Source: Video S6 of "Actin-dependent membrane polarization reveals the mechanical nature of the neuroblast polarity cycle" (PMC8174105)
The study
The authors film neuroblasts (asymmetrically dividing neural stem cells) in brain explants from third-instar Drosophila larvae. They ask how the plasma membrane behaves during division and how this relates to the Par polarity protein aPKC.

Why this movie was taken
It follows individual membrane patches (local enrichments of membrane marker) together with aPKC in one neuroblast; no drug treatment is indicated. Left: GFP-aPKC, expressed from its endogenous promoter (grey). Middle: mCherry-PH, which binds the membrane lipid PI(4,5)P2 and is driven by worniu-GAL4 in the neuroblast lineage (grey). Right: merge, aPKC green and membrane magenta. Yellow arrows point to a membrane patch and the matching position in the aPKC panel. Spinning-disk confocal stacks were taken every 20 s. The clock (min:s) runs from -05:00 to 11:20, probably relative to nuclear envelope breakdown. No scale bar is visible in the supplied frames.

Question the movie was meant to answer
Is there any relation between the position of a membrane patch and the aPKC signal at that patch over time?

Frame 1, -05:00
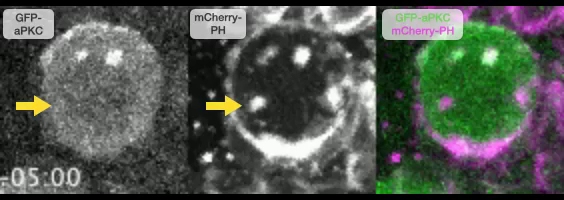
This larval brain neuroblast is a stem cell that divides unequally: one daughter stays a neuroblast, and the smaller, basal one becomes a ganglion mother cell. In earlier work, aPKC moved from the cytoplasm to the apical cortex during prophase, gathered into a cap through actomyosin-driven cortical flow, and excluded fate determinants such as Numb and Miranda by phosphorylating them. It dispersed again late in division. mCherry-PH reports PI(4,5)P2-containing membrane, so a bright patch could mean locally folded or microvillus-rich membrane, lipid enrichment, or both. The movie asks whether a patch's position relates to how much aPKC it carries.

The cell is round and probably in early prophase, five minutes before envelope breakdown if the clock is read that way. Most aPKC is still diffuse in the cytoplasm, with only a thin enrichment along the upper cortex, presumably the apical side. The membrane is already uneven. Two patches in the apical half coincide with aPKC spots, the brighter with the brighter. The arrowed patch, nearer the equator, has clear PH signal but no aPKC above background, and a patch on the opposite flank also lacks it. Membrane enrichment alone is therefore not enough to concentrate aPKC. The thick basal PH band, also without aPKC, may include membrane of adjoining progeny, which the driver also labels.

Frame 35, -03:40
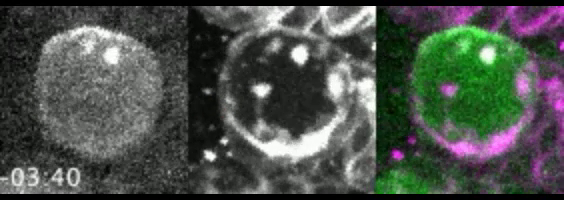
The arrowed membrane patch has begun moving toward the apical pole while still carrying no aPKC above background. It first slipped slightly basally until -04:20, then advanced by about a tenth of the cell's length by -03:40, in two similar 20 s steps. Whole-cell drift is unlikely, because the brightest apical patch made no such advance over the same steps.

At -03:40 a thin PH-positive strand links the patch to the basal membrane. Membrane may be drawn out under tension, perhaps by cortical actomyosin pulling on a surface fold, but actin is not labelled. The strand also appears just as PH-rich membrane on the opposite flank, which had swung into the rim at -04:20 and -04:00, comes back into view. It may therefore belong to a wider change in surface shape or orientation.

Meanwhile the apical cortical aPKC line has become somewhat stronger and more continuous, though much aPKC remains cytoplasmic. The bright apical patch still coincides with a strong aPKC spot, while the weaker one has shifted closer to the apical edge, with its aPKC merging toward the cortical signal. So movement begins before any detectable aPKC at the arrowed patch, suggesting it does not need local aPKC enrichment.

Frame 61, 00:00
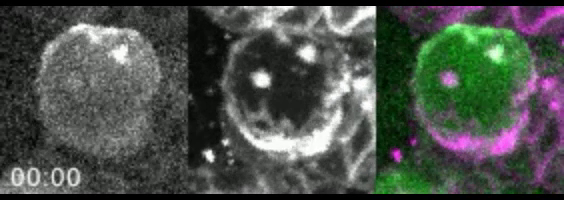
The arrowed membrane patch has moved further toward the apical pole in two advances separated by a pause: it gained until about -03:20, waited until -02:20, advanced again until -01:20, and has since barely moved. It now lies about 40% of the way from the apical to the basal pole. The early movement therefore did not continue steadily.

The cell surface is meanwhile changing in a repeating way. PH-rich folds spread over the visible face around -03:20, faded, returned around -01:20, faded again and are spreading once more at 00:00. The free flank sways in and out in step, and the bright apical patch shifts basally each time the folds appear. Neighbouring cells hardly move, so stage drift is unlikely; rotation or shifts in depth of this cell remain possible. In earlier work, cortical actin pulses deformed the whole neuroblast before mitosis [PMC8641948], so similar pulses are a plausible cause. The strand was probably part of one such episode.

At this patch aPKC is still nearly at background, with at most a faint trace at 00:00. The bright apical patch still carries strong aPKC, and the weaker one has merged with the apical cortex, where aPKC forms a clear cap. Cap growth thus does not automatically load aPKC onto every patch. aPKC is still dimmer over the middle of the cell, as expected while a nucleus excludes it, so envelope breakdown is not evident at 00:00.

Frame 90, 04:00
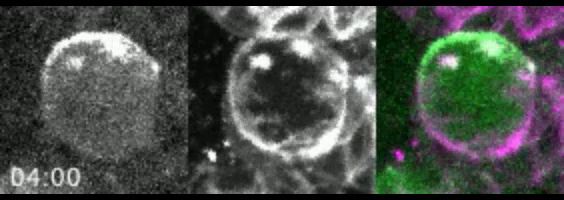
The arrowed membrane patch has now acquired aPKC, after most of its early movement was over. An aPKC spot is first reliably detectable there at 00:40, while the patch was still creeping, and is clear by 01:40 to 02:00. It persists through 04:00 with fluctuating brightness, so the faint trace at 00:00 was probably the start. The patch then made its next clear advance, mostly between 01:20 and 03:00 and about a tenth of the cell's length, and held steady afterwards. Loading thus began before this second approach, not as its result.

The PH-bright area of the patch also grew, to nearly twice its earlier average. aPKC excess over the cytoplasm rose several-fold more, so recruitment is likely in addition to denser membrane, although saturated PH signal hides the true membrane gain.

Meanwhile aPKC has become a much stronger apical cap that ends sharply on both flanks, and the bright apical patch has joined it. As the cap strengthened, the patch may have come within the reach of apical recruitment, but cell-cycle-timed recruitment would look similar. aPKC still tends to be weaker over the lower middle of the cell, so the nucleus is probably still intact. The surface folds keep returning about every two minutes. Basal PH-rich membrane still lacks aPKC, now as a thinner, smoother band.

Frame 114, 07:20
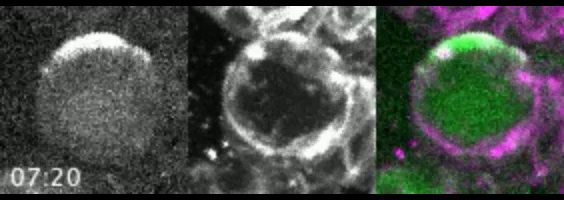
The arrowed membrane patch has joined the apical cap, and its aPKC is no longer a separate spot but part of the cap. The patch barely moved until about 06:20, keeping its own variable aPKC spot. It then advanced over several successive 20 s intervals to reach the apical edge by 07:00 to 07:20. It remains PH-rich on arrival, so joining the cap has not dispersed it.

As the patch arrived, the cell interior changed. Until about 05:20 aPKC tended to be weaker over the middle of the cell; by 06:40 it was nearly even, and within the next 20 to 40 s it became brighter in a rounded central region than in the surrounding cytoplasm. Entry of GFP-aPKC into the nucleus marks nuclear envelope breakdown in earlier work [PMC6524966], so breakdown probably occurs here, near 07:00, rather than at the clock's zero. A nuclear marker would be needed to confirm this.

The cap drew in from the flanks at the same time and became shorter and more uniform, with only weaker aPKC left at its edges. Cortical actin flow turns sustained and apical close to envelope breakdown in other neuroblasts [PMC8641948], so patch and cap are plausibly carried by the same cortex as the cell passes from prophase into prometaphase. Their convergence does not show that aPKC pulls the membrane or the reverse.

The earlier bright apical patch has flattened into the cortex. PH-rich membrane lower on the opposite flank and at the basal side still carries little or no aPKC, so membrane density alone still does not predict it.

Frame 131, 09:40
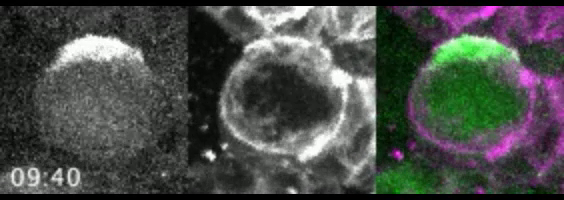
The arrowed membrane patch has lost its separate identity and been absorbed into the apical domain, while aPKC remains concentrated there. The patch stayed compact until about 07:40 and kept creeping toward the pole; it had flattened against the cortex by 08:20, and by 08:40 was only part of a continuous PH-rich apical line. It therefore survived arrival, but not for long. Its folds probably spread into the apical surface, although rotation out of the imaged volume could contribute.

The aPKC cap outlasts the patch and changes shape rhythmically. It was deep and peaked at 08:20 to 08:40, became shallow with a smoothly rounded outline and a weak flank extension at 09:00, then deepened again by 09:40, when the apical surface bulges slightly with shallow shoulders. This suggests the apical cortex gathers in pulses rather than contracting steadily, although small rotations could add to it. Retaining aPKC therefore does not require a discrete patch.

aPKC also stays brighter over the middle of the cell than around it, as expected if the nuclear region is now open to it. No cleavage furrow or cap dispersal is visible, so the cell is plausibly in prometaphase or metaphase. A bright PH-rich spot on the opposite flank, perhaps at a neighbour contact, still lacks aPKC.

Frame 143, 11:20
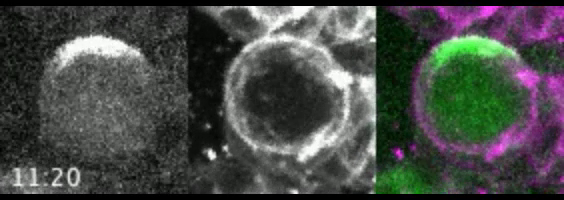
The apical domain remains gathered, with another change of shape but no clear start of relaxation. The bulge and its shoulders smooth out between 10:00 and 10:40, and the cap becomes shallower while staying bright at the pole. Weak aPKC reaches a little further down the flank away from the neighbouring cells at 10:20 and 10:40, then draws back again by 11:00. The cap did not spread: it is at least as narrow at 11:20 as at 09:40. A similar shallow, rounded phase at 09:00 was followed by regathering, so this probably is another swing of the same cortical rhythm or a small rotation rather than cap disassembly.

The PH-positive folds and strands across the cell body retreat toward the rim, most of them by 10:40, leaving a smoother, rounder outline, again much as at 09:00.

The outline stays round and no furrow forms, so anaphase onset is not seen. In earlier work the cap stayed stable for about four minutes, from shortly after envelope breakdown through metaphase, and broke into patches that spread basally after anaphase onset [PMC6524966]. With breakdown probably near 07:00, a persistent cap here fits metaphase.

No discrete arrowed patch reappears. Across the movie it moved apically before gaining clear aPKC, then merged with the cap; this links patch position to aPKC without showing which drives which.

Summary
This neuroblast gathers folded, PI(4,5)P2-containing membrane and aPKC at its apical pole before dividing, probably through cortical flow. At -05:00 aPKC was mostly cytoplasmic. Two apical patches already carried it, but the arrowed patch, near the equator, did not. That patch started apically at about -04:20 and advanced in two steps until -01:20. Its aPKC became detectable at 00:40 and clear by 02:00, and it advanced again between 01:20 and 03:00 while a sharp-edged apical cap built up. After a pause it moved from 06:20, reached the apical edge by 07:00 to 07:20, flattened by 08:20 and was part of a continuous apical membrane line by 08:40. Around 07:00 the cap also narrowed and aPKC switched from even or weaker to stronger over the middle of the cell, probably marking nuclear envelope breakdown. The cap then stayed narrow to 11:20, with pulsing depth. Surface folds came and went about every two minutes throughout. No furrow formed, so polarization is covered but division is not. Actomyosin, the likely motor, is unlabelled.

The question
The movie answers partly: there is a relation, but it depends on position and time. The arrowed patch lacked clear aPKC near the equator (-05:00, -03:40), had at most a trace at 00:00 when about 40% of the way from the apical to the basal pole, gained a detectable spot from 00:40 and carried more once nearer the pole (02:00 to 04:00). Patch and aPKC then joined the cap together (07:00 to 07:20). Other patches fit: apical ones had aPKC from -05:00, while flank and basal membrane mostly lacked it throughout. The first movement preceded detectable aPKC, so local aPKC enrichment seems unnecessary to start it; loading in turn began before the second approach, so it did not need arrival at the cap. Position and cell-cycle time changed together in this one cell, so the movie cannot separate them or show which drives which.

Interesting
1. The cell surface changes in a cycle of about 110 s: folds spread over the visible face, the free flank sways and the bright apical patch shifts basally, while neighbouring cells hardly move. The cycle is clear; its cause is a guess. Actin pulses that deform neuroblasts are known [PMC8641948], but rotation of this cell could look similar. The arrowed patch's first two advances fall in step with it, the later ones do not. Imaging F-actin or myosin with the patch in full volumes would test this.

2. Basal PH-rich membrane thins from about 00:00 to 09:00 while PH signal rises over the apical half and neighbouring membranes stay nearly constant. Basal folds may supply membrane to the apical side. Bleaching is an unlikely cause, but neighbouring progeny carry the same marker and the cell may rotate. Photoconverting basal membrane in a neuroblast labelled alone would track its fate.

3. The last approach of the patch, the narrowing of the cap and the entry of aPKC into the middle of the cell coincide near 07:00. Envelope breakdown may therefore fall there and not at the clock's zero, and may accompany the final gathering of apical membrane. Confidence is moderate, since a projected view blurs the nucleus. A chromosome or nuclear marker in the same cell would test it.

